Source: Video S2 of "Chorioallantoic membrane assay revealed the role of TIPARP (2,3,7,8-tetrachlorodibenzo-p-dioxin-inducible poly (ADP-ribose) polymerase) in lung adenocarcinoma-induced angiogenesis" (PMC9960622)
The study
The authors place human lung adenocarcinoma cells (A549 and derivatives) or cell line-derived organoids on the CAM, the respiratory membrane of the chick embryo, and examine engraftment, invasion and blood vessels around the graft.

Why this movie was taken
It is one of a set filming blood flow in the living CAM with different transplants or none. Here the graft is A549 cells carrying retroviral GFP, the control for A549 cells carrying OCT3/4, KLF4 and SOX2. Cells were dropped on the CAM on embryonic day 10; eggs were kept until day 15, the probable day of filming. A TOKU Capillaro magnifying camera was used, which lets moving red blood cells be seen. Colours are natural; no fluorescence is described. The caption says the white mass is the transplanted cells. Single view; a later part is labelled "high power field". No clock or scale bar is visible in the supplied frames, and real timing is not stated.

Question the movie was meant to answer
What do the blood vessels at and around the control graft look like, and how does blood move through them?

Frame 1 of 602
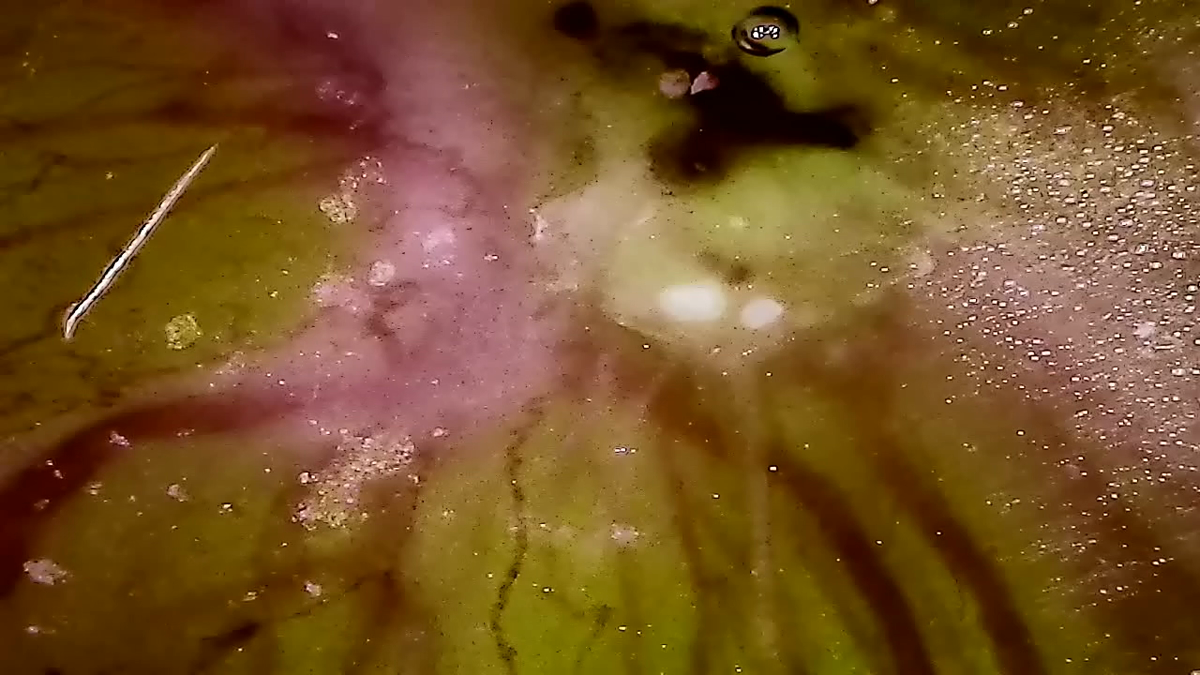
The chorioallantoic membrane is the chick embryo's lung: beneath a thin chorionic epithelium, a dense capillary plexus exchanges gas with air through the shell, fed by allantoic arteries and drained by veins in the underlying mesoderm. The embryo's heart drives this circulation, and haemoglobin in its nucleated red cells makes the vessels dark here. Because adaptive immunity is still immature at this age, human A549 cells can engraft, and growing tumour cells can draw on host vessels through signals such as VEGF. This graft carries only GFP, so it sets the baseline for how the membrane's vessels and flow accommodate A549 cells without the added reprogramming factors.

The graft, probably about five days old, appears to be the pale, hazy mass near the centre, whose tint in natural light is not evidence of GFP. Several broad, blood-filled host vessels run toward its margin, with finer branches between them, while the mass itself shows no clear vessel network, either because it has few vessels or because opaque tissue hides them. The adjoining hazy, blood-tinged band may be thickened or folded membrane; the dark patch beside the graft could be clotted or pooled blood. Converging vessels could reflect recruitment, contraction of the membrane or pre-existing anatomy, and one frame cannot show whether they are perfused.

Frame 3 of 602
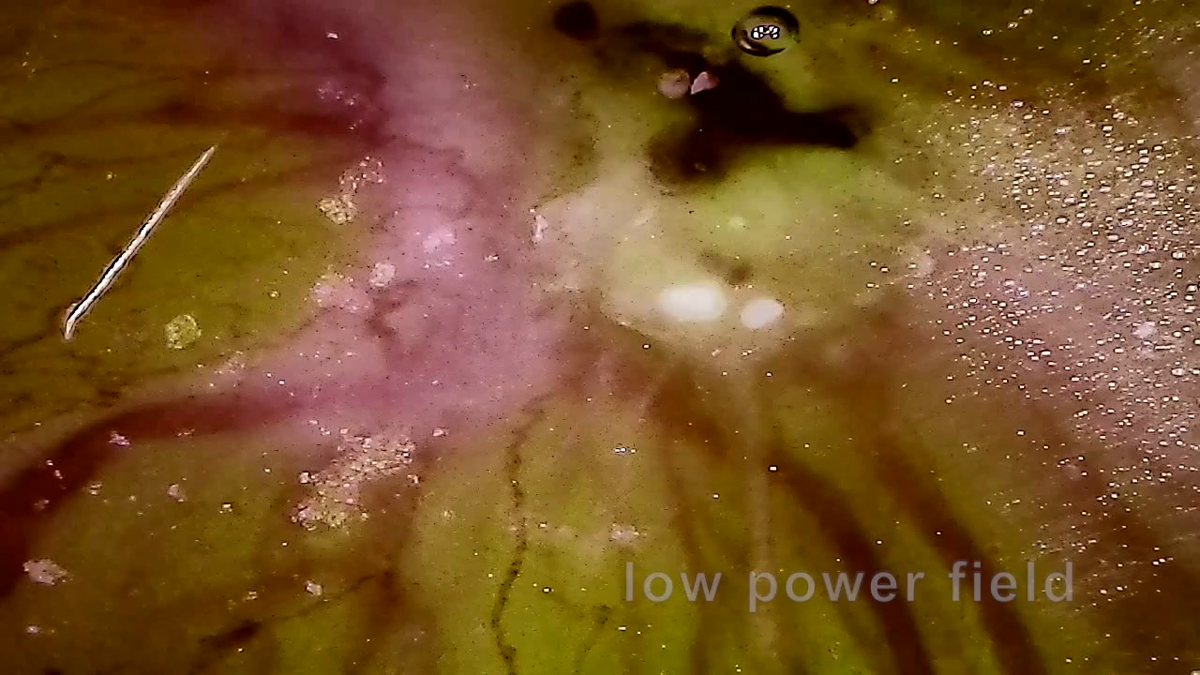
The membrane and graft did not visibly change over these two frames. The host vessels keep the same course and width up to a diffuse, reddish-brown zone just outside the pale mass, where the broad ones lose their edges, and the dark patch beside it keeps its outline. That is expected if the frames are only a fraction of a second apart, as is likely: endothelial sprouting and tumour growth take hours to days.

The stillness does not mean the blood has stopped. A broad vessel packed with red cells looks evenly dark whether its contents move or not, because one cell is replaced by another just like it. Flow shows best in narrow vessels, where cells and plasma gaps pass separately. The new caption calls this a low power field, so this view probably serves mainly to show how the vessels are arranged around the graft. Perfusion, and whether any vessels enter the mass, remain undecided.

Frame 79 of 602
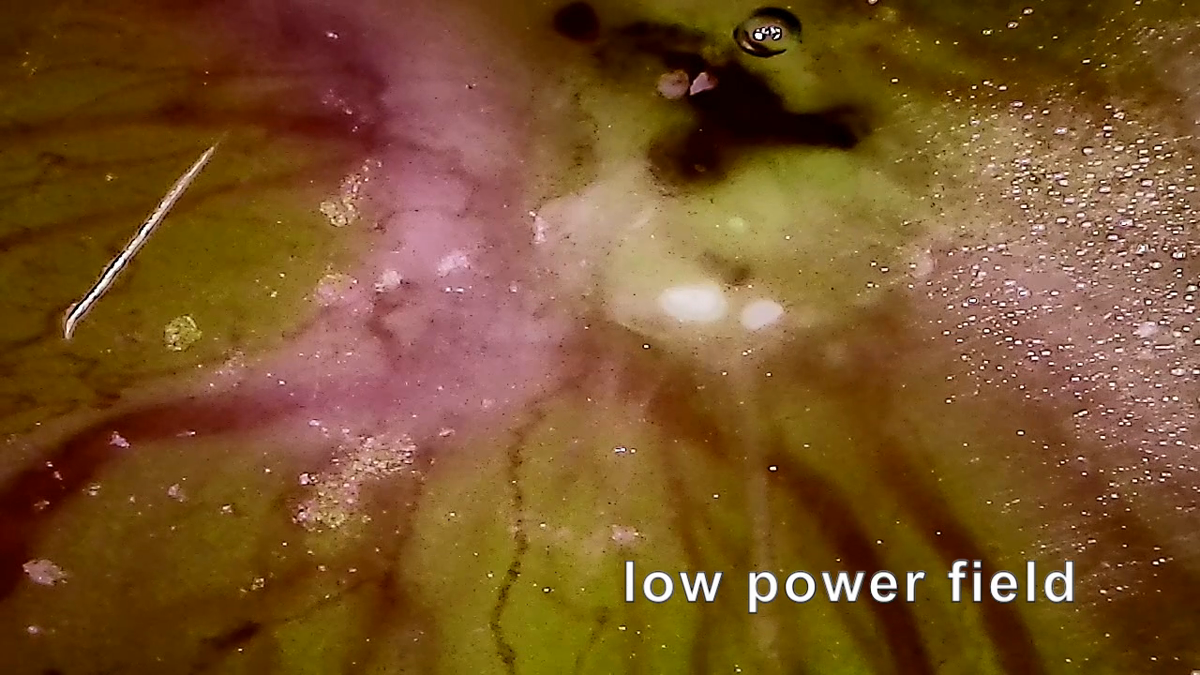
The thin, beaded vessel beside the graft is carrying blood, and it carries it toward the graft. Its dark beads advance along a fixed course from one frame to the next, by roughly a third of the vessel's width per frame, while the vessel itself stays in place. Clumps of nucleated red cells separated by plasma would produce this, passing nearly in single file where the lumen is narrow. A shorter vessel nearby carries a similar pattern the same way. Because blood here moves toward the mass, these vessels probably feed the tissue at its edge, though the pattern fades before the graft, so entry into it is not shown.

The broad vessels stay filled and keep their width, with no dilation or new bleeding. Their packed red cells give no pattern to follow, so their flow cannot be read. Arterial pulsation could still be present, since a chick embryo's heart at this age beats several times a second and the width changes would be small. The dark patch keeps its shape, which fits clotted or pooled blood but does not prove it. Perfusion of the mass itself remains unresolved.

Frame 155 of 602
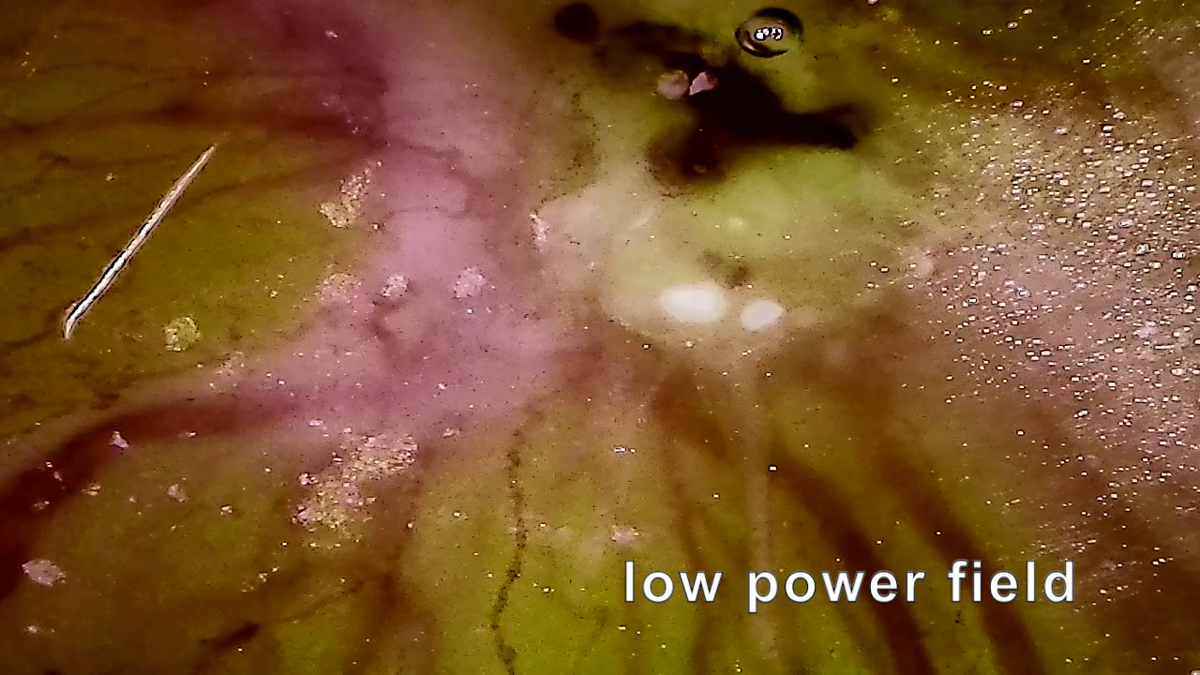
Blood keeps moving toward the graft in the thin beaded vessel, slightly slower than before, at a little under a third of its width per frame. A somewhat wider host vessel running up below the mass carries a pattern toward it too, so more than one vessel delivers blood to the reddish zone at the graft's edge. The broad vessels keep their width and filling and show no pattern, neither new bleeding nor a vessel network in the mass appears, and the dark patch does not move.

A second, slower movement lies outside the circulation. A pale flake over the hazy, blood-tinged band drifts toward the graft by about three widths of the thin vessel over this interval, while a neighbour creeps less and the vessels beneath them stay put. Loose material carried by a thin fluid film on the membrane would do this, and the fixed vessels argue against the embryo shifting the whole membrane. Flakes follow no vessel, whereas the red-cell pattern stays within one, so the two movements can be told apart.

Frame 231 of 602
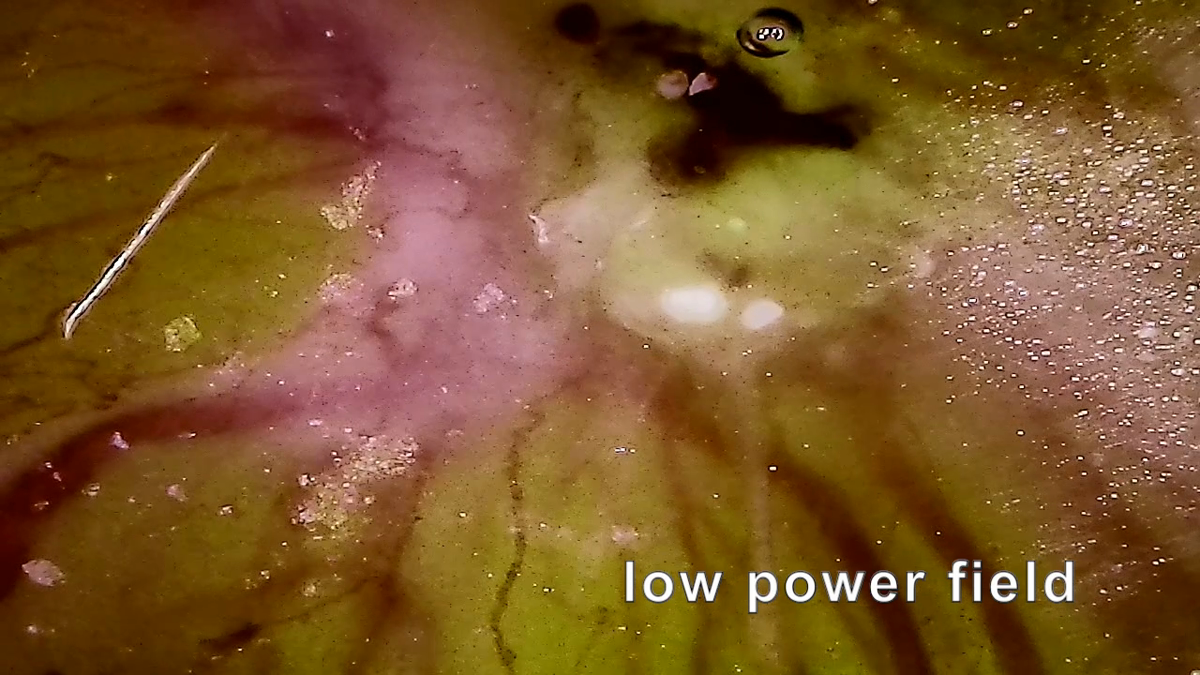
The thin vessel beside the graft still carries red-cell clumps toward it, but more slowly, at about a quarter of its width per frame. The vessel's course and width do not change, so the slowing probably reflects lower driving pressure or higher resistance elsewhere rather than local constriction; a slow change in heart output, cooling of the opened egg, or a shift of flow to other branches could each do it. The beads look rearranged from frame to frame because new clumps keep replacing old ones.

The broad vessels stay filled and constant in width up to the diffuse zone outside the graft, so they add no evidence about flow, and the mass still shows no vessel network.

On the surface, bright specks stream along the membrane toward the graft faster than the blood in the thin vessel moves across the view, while larger flakes over the blood-tinged band drift slowly the same way. The specks cross tissue without following vessels, so they are probably debris in a moving surface film.

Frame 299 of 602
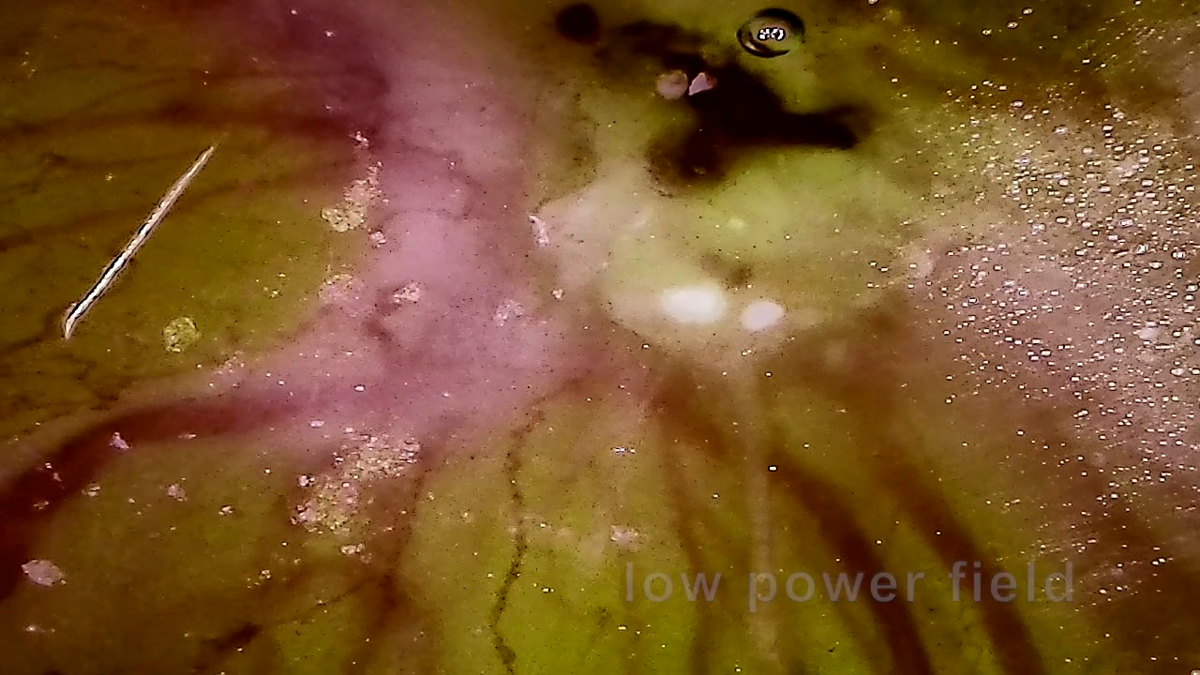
The circulation around the graft keeps running without a change in its plumbing: the broad vessels keep their course and width, the mass gains no visible vessels, and the thin vessel goes on carrying red-cell clumps toward the graft. Its flow is now steady at about a fifth of its width per frame, roughly 40% slower than early in the recording. The beads are easier to follow at this lower speed. The slowing occurs without any visible narrowing, so its cause probably lies upstream or downstream of this stretch.

Two broad vessels beside the mass fade into the diffuse, reddish-brown zone just outside it. They may dive deeper, split into branches too fine to resolve, or be veiled by thickened membrane, so their entry into the graft cannot be assumed.

The loose flake over the blood-tinged band creeps on toward the graft while the vessels stay fixed, and bright specks still stream the same way across the membrane, again suggesting surface fluid.

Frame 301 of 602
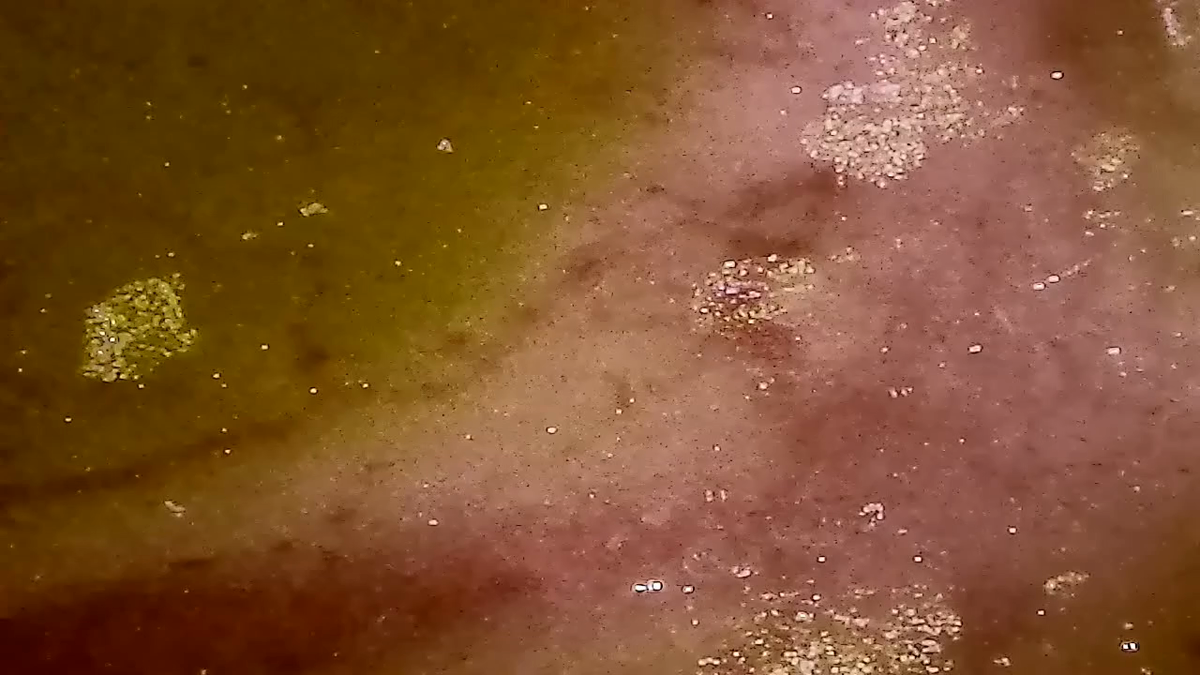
The abrupt change is a switch to a closer view of the membrane, not a response of the tissue. The pattern of flakes and the broad vessel entering from one side suggest that this is the hazy, blood-tinged band beside the graft. The white mass itself appears to lie outside the view, so this shot can test flow in the neighbouring host membrane but probably not inside the A549 cells.

Here the broad vessel loses its margins as it enters the band, and a finer dark vessel curves along the band's edge. The redness between them is diffuse and mottled, as blood in the dense, unresolved capillary plexus would look, though leaked blood or deeper vessels veiled by thickened tissue remain possible. The flakes resolve into clusters of glinting grains, probably surface debris or shed epithelium. Across the first frames of this view no moving red cells can be identified, so perfusion is still undecided.

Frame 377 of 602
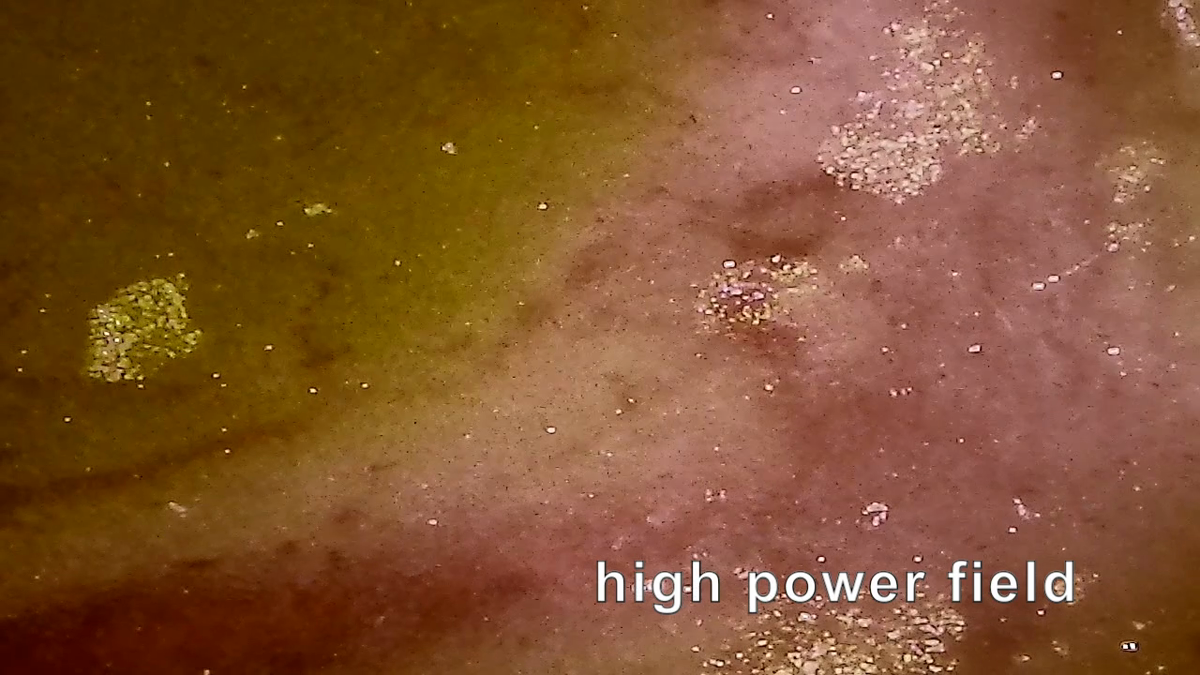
Blood is moving through the host bed beside the graft. In the finer vessel along the band's edge, darker and paler stretches of the red-cell column travel inward from the surrounding membrane toward the reddish band and graft, at about a third of the vessel's width per frame. In a thin curved branch inside the band, the pattern runs the opposite way, out toward the broad vessel, almost twice as fast across the view. Blood entering by one small vessel and leaving by another is what a capillary plexus needs, so the edge vessel is probably a feeding arteriole and the curved branch a draining venule, though the link between them is not visible. Fine branches in the darker membrane also carry moving patterns. The broad vessel is too evenly filled to read.

The grainy clusters are not all fixed to the tissue. The largest slides toward the graft several times further than the vessels shift, and small dark smudges stream over the red membrane on smooth curving paths toward the graft, crossing tissue rather than keeping to vessels. They are probably surface material in a fluid film, not red cells. The vessels and other clusters creep only slightly in the same direction, while a few isolated specks stay fixed, as they would on the optics.

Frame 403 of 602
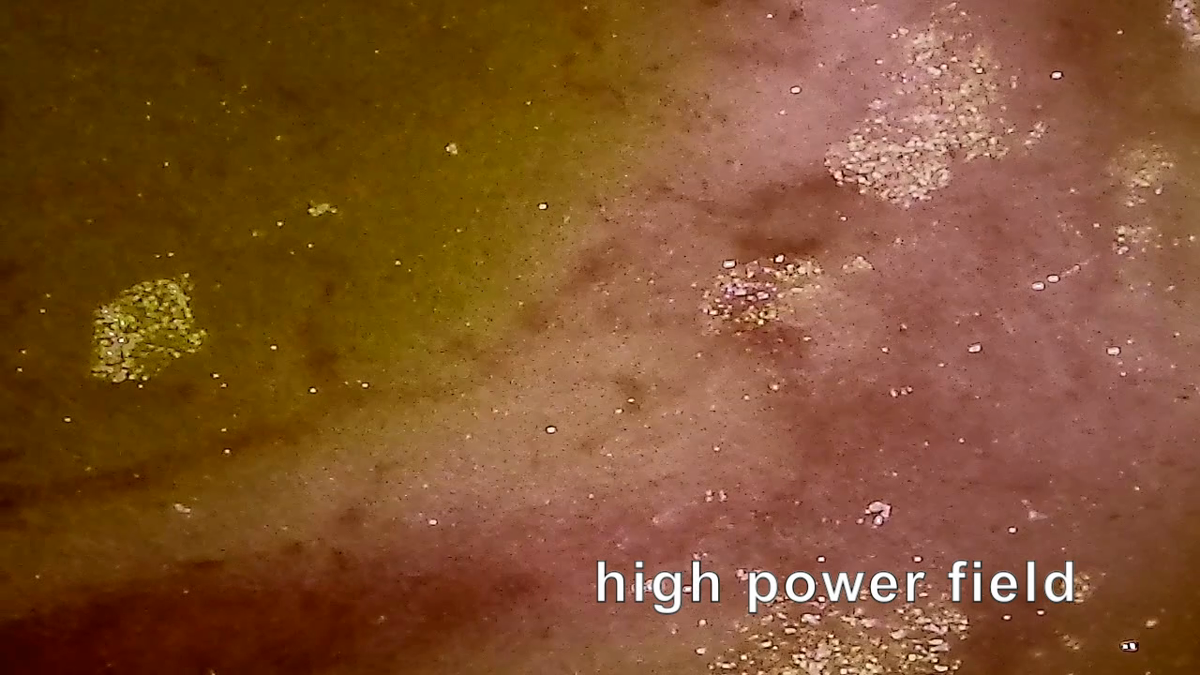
The membrane makes a short, quick shift late in this interval: the edge vessel, the broad vessel, the dark patch and the grainy clusters all move together toward the graft, by about a quarter of the edge vessel's width. Because vessels and surface clusters move alike, this is the whole membrane moving under the camera, from an embryo movement, an amnion contraction or handling of the egg or camera. Slow contraction of the chorioallantoic membrane is known after day 13 (PMC6303259), but a step this brief is more like a push. The isolated bright specks do not follow, so they probably lie on the optics.

The circulation continues through it. Red-cell patterns still run inward along the edge vessel and outward along the curved branch in the band, in the same directions and at similar speeds as before. The vessels keep their width and filling, and nothing suggests that bleeding or dilation has begun. The small dark patch between two clusters flattens in outline at about the same time, which a tilt or change in focus would explain better than a change in its blood.

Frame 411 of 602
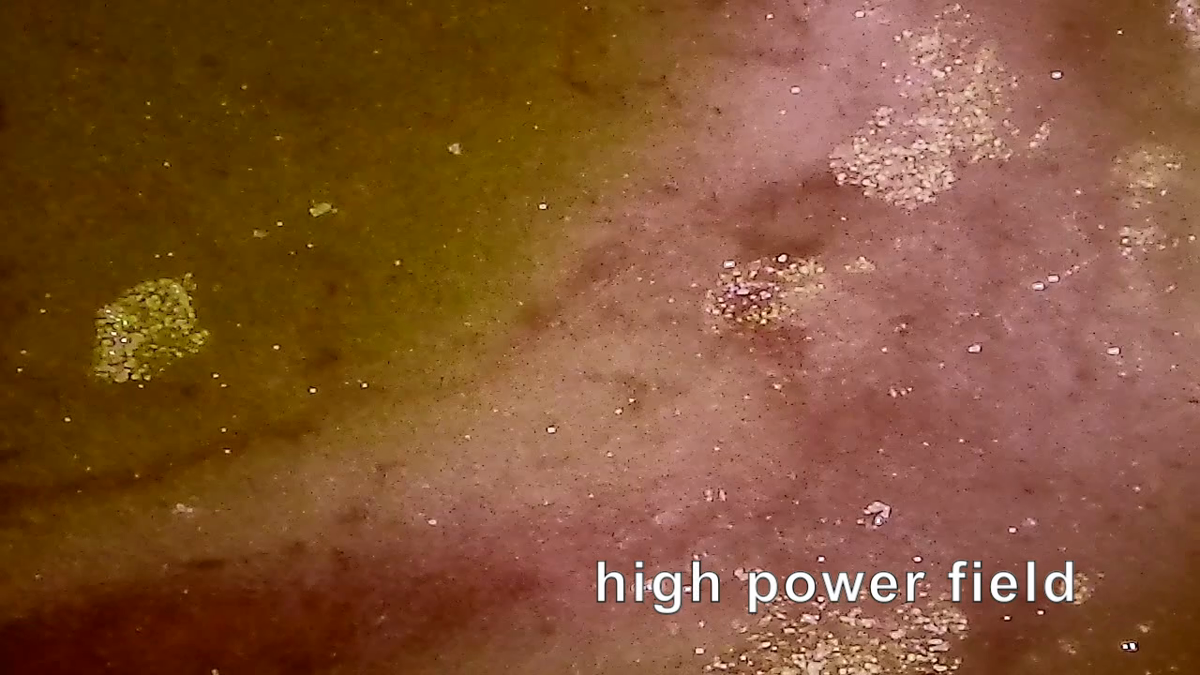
The host bed goes on being perfused while the membrane finishes its small shift. Darker and paler stretches of blood still travel inward along the edge vessel at about the same speed, and the vessel keeps its course and width, so the push that moved the membrane did not interrupt flow.

The vessels, the clusters and the dark patch end slightly further toward the graft and then stop together; they do not swing back and forth, so this is not a heartbeat rhythm. The isolated specks stay where they were, as they would on the optics.

The small dark patch regains a curved outline within a few frames, which argues against new bleeding or growth. The whole view also dims and brightens again here, as a camera adjusting its exposure would do, so changes in how sharply the patch and the edge vessel show should not be read as blood entering or leaving them.

